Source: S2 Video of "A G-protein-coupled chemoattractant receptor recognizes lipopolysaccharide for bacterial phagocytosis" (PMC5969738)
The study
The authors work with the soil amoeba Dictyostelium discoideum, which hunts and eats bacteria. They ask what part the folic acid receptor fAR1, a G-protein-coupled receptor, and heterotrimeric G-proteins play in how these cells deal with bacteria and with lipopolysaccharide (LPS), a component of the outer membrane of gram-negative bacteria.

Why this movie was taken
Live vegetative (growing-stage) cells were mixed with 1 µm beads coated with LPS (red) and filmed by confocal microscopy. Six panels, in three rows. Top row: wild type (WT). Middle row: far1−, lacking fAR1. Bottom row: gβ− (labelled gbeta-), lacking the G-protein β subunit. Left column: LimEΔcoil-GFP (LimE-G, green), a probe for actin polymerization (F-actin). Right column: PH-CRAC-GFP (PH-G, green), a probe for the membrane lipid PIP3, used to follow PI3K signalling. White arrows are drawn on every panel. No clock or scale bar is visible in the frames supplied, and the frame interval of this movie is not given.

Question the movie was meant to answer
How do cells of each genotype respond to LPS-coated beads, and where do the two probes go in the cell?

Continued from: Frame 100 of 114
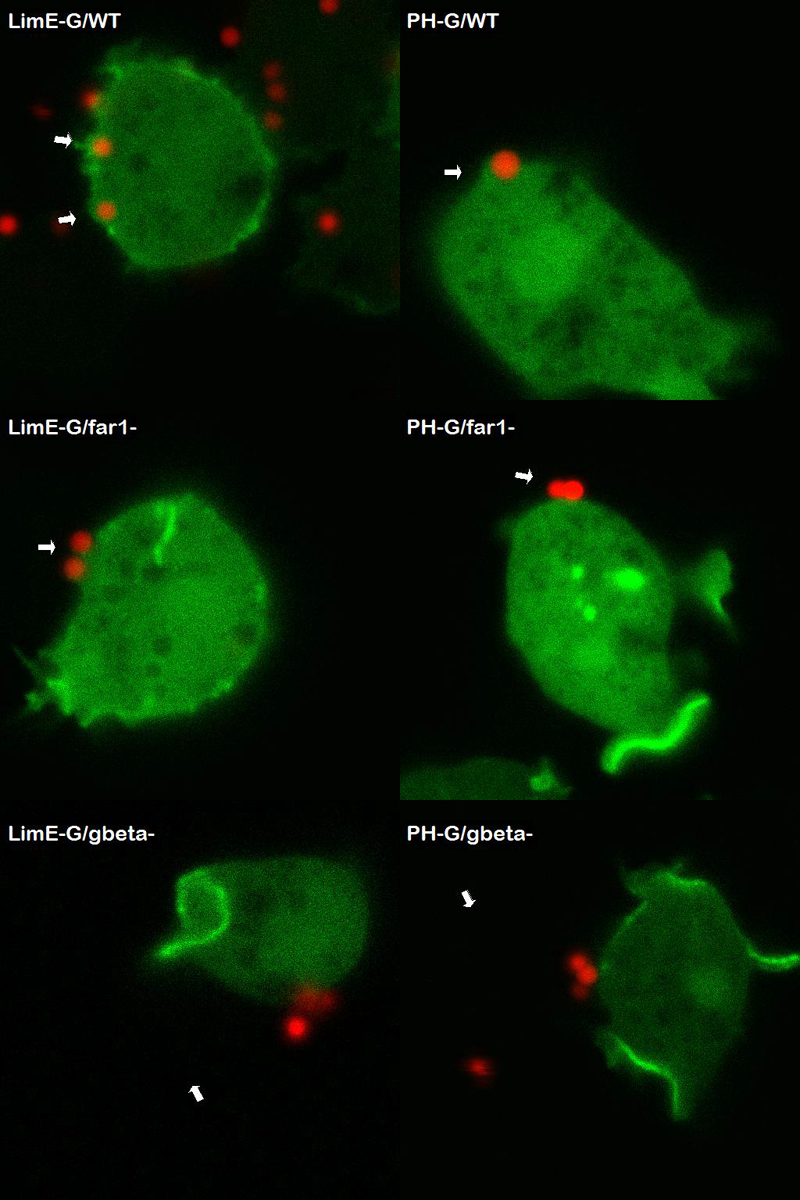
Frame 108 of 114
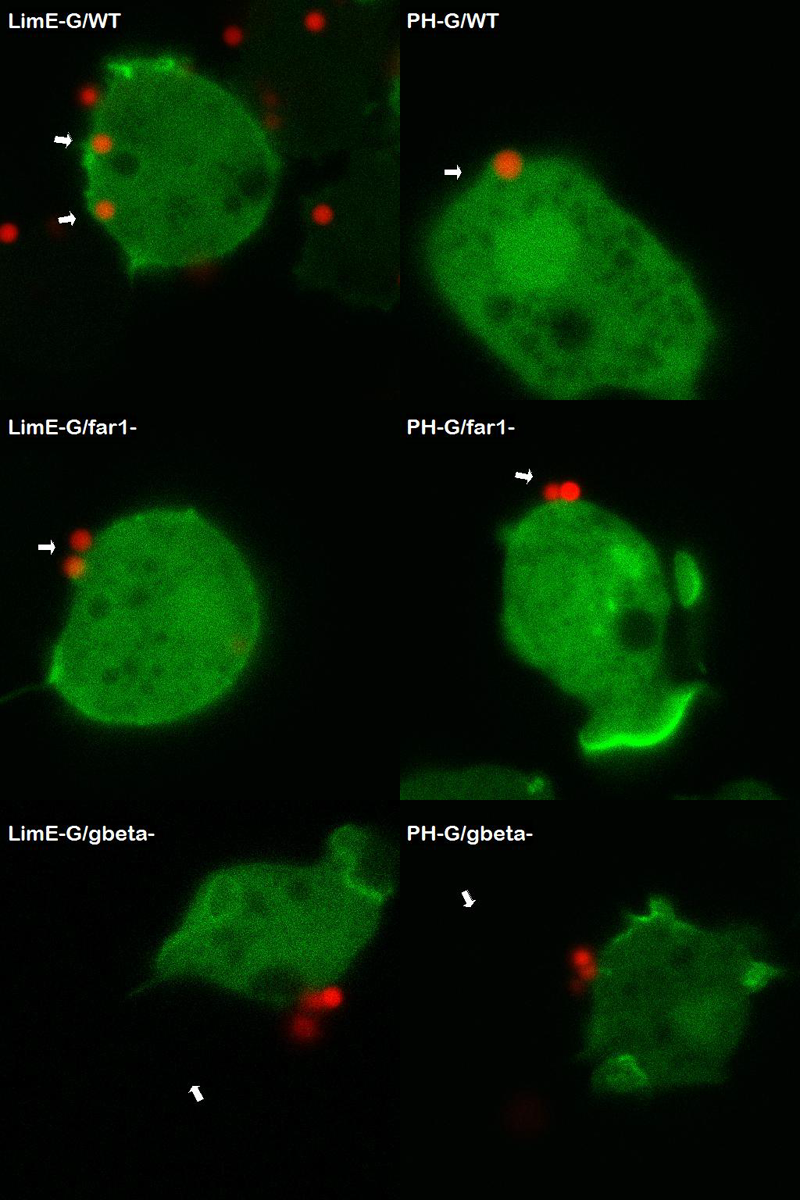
The gβ− PH cell folds its PIP3-rich ruffles inward at sites away from its beads, probably as macropinocytic cups. Its lower flank sheet shortens and curls into a nearly closed loop at the cell edge, the opposite sheet draws back into a compact patch, and the leading arc crumples into a small peak as the cell contracts. The PIP3 that had spread along the edge toward the bead cluster weakens without ringing a bead, so it was probably ruffle membrane, not a delayed response to LPS. The beads stay attached, again separating adhesion from uptake.

The other panels repeat earlier sequences. The gβ− LimE ring fades as a curved F-actin front forms at the opposite end. The far1− LimE strand shrinks to a spot and disappears, and the far1− PH cell's internal PIP3 bodies dim while its sheet stays bright; their beads remain unmarked. The wild-type LimE cell keeps both arrowed beads just inside, with actin outside the upper one. The wild-type PH bead has no clear PIP3 ring yet.

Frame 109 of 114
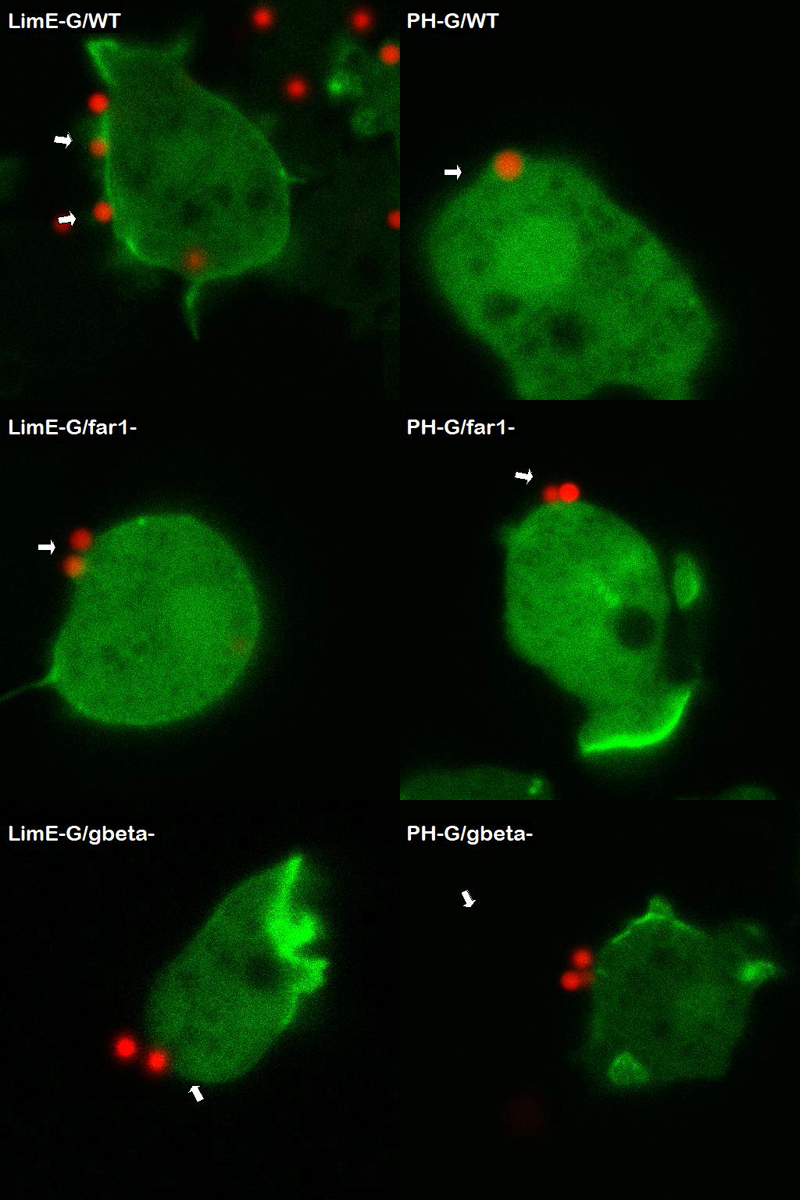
Two cells appear transformed in a single frame, too fast for cell remodelling, so the wild-type and gβ− LimE sequences have most likely restarted. Each jump sets the start of a sequence against its end. The wild-type cell goes from holding both arrowed beads just inside its edge to having them at its flank, so nothing has been expelled. The gβ− cell returns to a strong F-actin ruffle at the pole opposite its beads; at the end of its sequence it still carried beads outside, with no actin cup around them. It therefore polymerizes actin vigorously, but not at the bead contact.

The gβ− PH cell, still apparently new, tightens its lower PIP3 loop into a smaller body, probably a macropinocytic cup nearing closure. Its PIP3-rich leading edge slopes toward the beads but does not wrap them. In far1−, the PH cell's internal PIP3 bodies dim further while its sheet persists, and beads in both far1− cells stay unmarked. The wild-type PH cell is essentially unchanged, with no clear PIP3 ring.

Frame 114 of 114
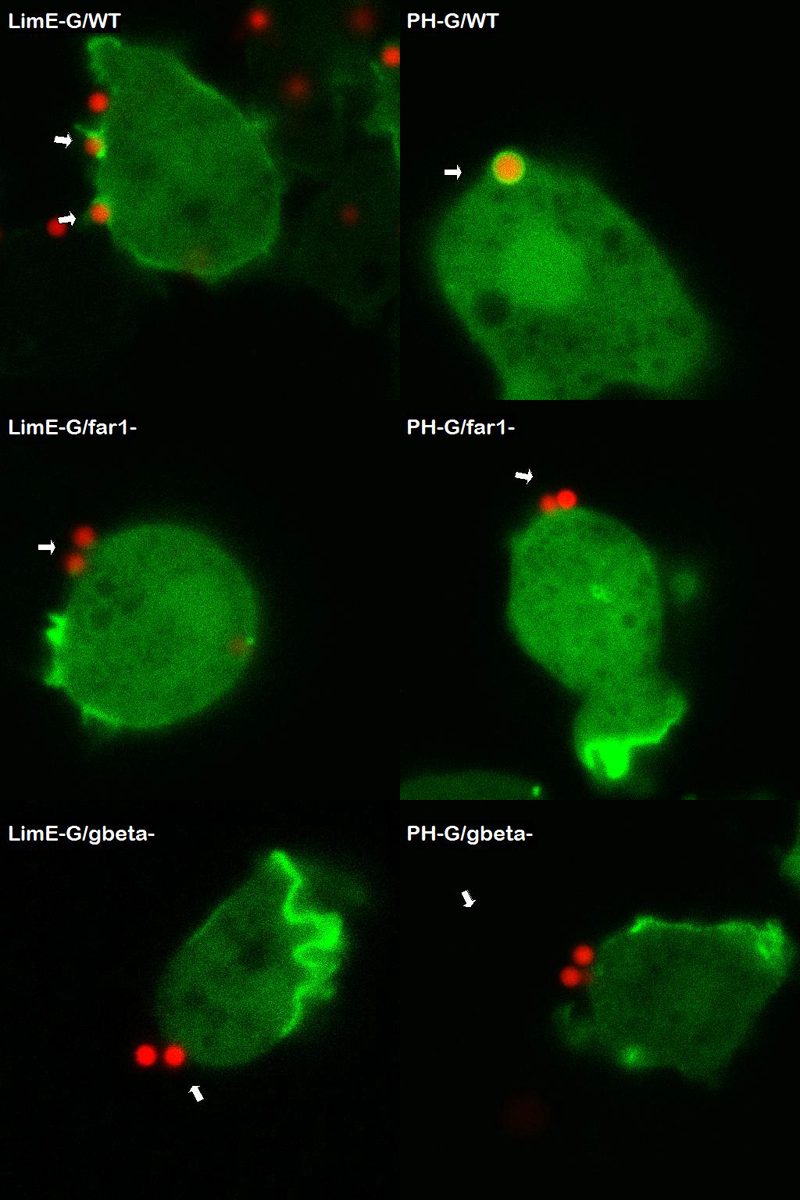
The wild-type cells end the movie responding at the bead contact, while the mutants respond elsewhere. In wild type, PIP3 rises from almost nothing to a complete ring around the PH cell's bead within a few frames, and F-actin gathers at both arrowed LimE beads, with a projection beside the upper one. Both repeat earlier sequences.

The gβ− PH cell, still apparently new, broadens and extends a PIP3-lined front away from its beads. Its lower loop shrinks to a spot, probably a macropinosome closing and losing PIP3. A faint lobe emerges below the beads but encloses none.

The far1− PH cell folds its sheet into a dense PIP3 mass and its dark vacuole shrinks away, perhaps a contractile vacuole discharging or leaving focus. The far1− LimE cell sprouts F-actin projections below its unmarked beads, and the gβ− LimE ruffle unfolds opposite its pair.

Together, these cells suggest that fAR1 and Gβ couple LPS-bead contact to local PIP3 and actin, though each panel shows essentially one cell.

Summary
*Dictyostelium* engulfs a particle by building an actin-driven cup around it, and PIP3 marks the forming phagosome until it is cleared. In the wild-type LimE cell, F-actin gathers at two bead contacts by frame 6 and nearly rings the upper bead by frames 10–12. It rings the lower bead at 17–20 and has left it by 25, and both beads sit just inside the edge by frame 34, although closure is not resolved. In the wild-type PH cell, cytoplasm wraps the bead by frame 14, PIP3 rings it from 15, peaks around 25, falls steeply after 34 and is gone by 46 as the bead moves about two bead diameters deep.

The far1− and gβ− cells keep building F-actin- and PIP3-rich ruffles and cups, probably macropinocytic, while their beads stay attached but unenclosed. Five panels loop, repeating frame for frame: wild-type LimE every 36 frames, wild-type PH every 48, gβ− LimE every 54, far1− LimE from frame 76 and far1− PH from 94. Only gβ− PH is new throughout. Later wild-type engulfments are therefore not new events. With no frame interval given, durations are unknown.

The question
The movie answers the question partly. Where the probes go is clear: in wild type, both concentrate at LPS-bead contacts (LimE, frames 6–25; PH, 15–40) and are later lost from the beads as these come to lie inside, consistent with phagocytosis. In far1− and gβ− cells, both probes work but concentrate in ruffles, cups and internal bodies away from the beads (frames 34, 70, 91, 100). The early PIP3 beside the gβ− beads (frame 1) never became a cup. This suggests that fAR1 and Gβ couple bead contact to local PIP3 and actin. With essentially one cell per panel, replays, focal shifts and no uncoated-bead or rescue controls, it cannot establish frequency, LPS specificity or direct LPS–fAR1 binding. In other work, far1-null cells took up labelled *E. coli* as well as rescued cells, whereas Gβ-null cells took up little (PMC5476428), so fAR1's part may depend on the particle.

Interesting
1. Mutant beads stay attached without being engulfed, and the gβ− cells trail theirs as they move. Adhesion may be separable from G-protein signalling. I am fairly confident of the attachment, less of its basis. Bead retention under flow could be measured in each genotype, with and without adhesion receptors such as SibA.

2. PIP3 appears as a ring on all sides within about one frame (14–15), after cytoplasm has already closed up around the bead, rather than visibly spreading from the contact. PI3K may act mainly once membrane has wrapped the bead, rather than starting the cup. I am confident of the order in this plane, but not that it is general: it is one cell, and actin was filmed in another. Fast three-dimensional imaging of both probes in one cell, with PI3K inhibition, would test this.

3. A wild-type bead beside the two engulfed ones twice gains a brief but strong actin patch (frames 17–18 and 26–27), yet stays outside. The cell may start cups readily but complete them only where contact or LPS density is sufficient. I am sure of the different outcome but not its cause, since bead coating or contact out of plane could vary. Beads with graded, measured LPS loads would test it.

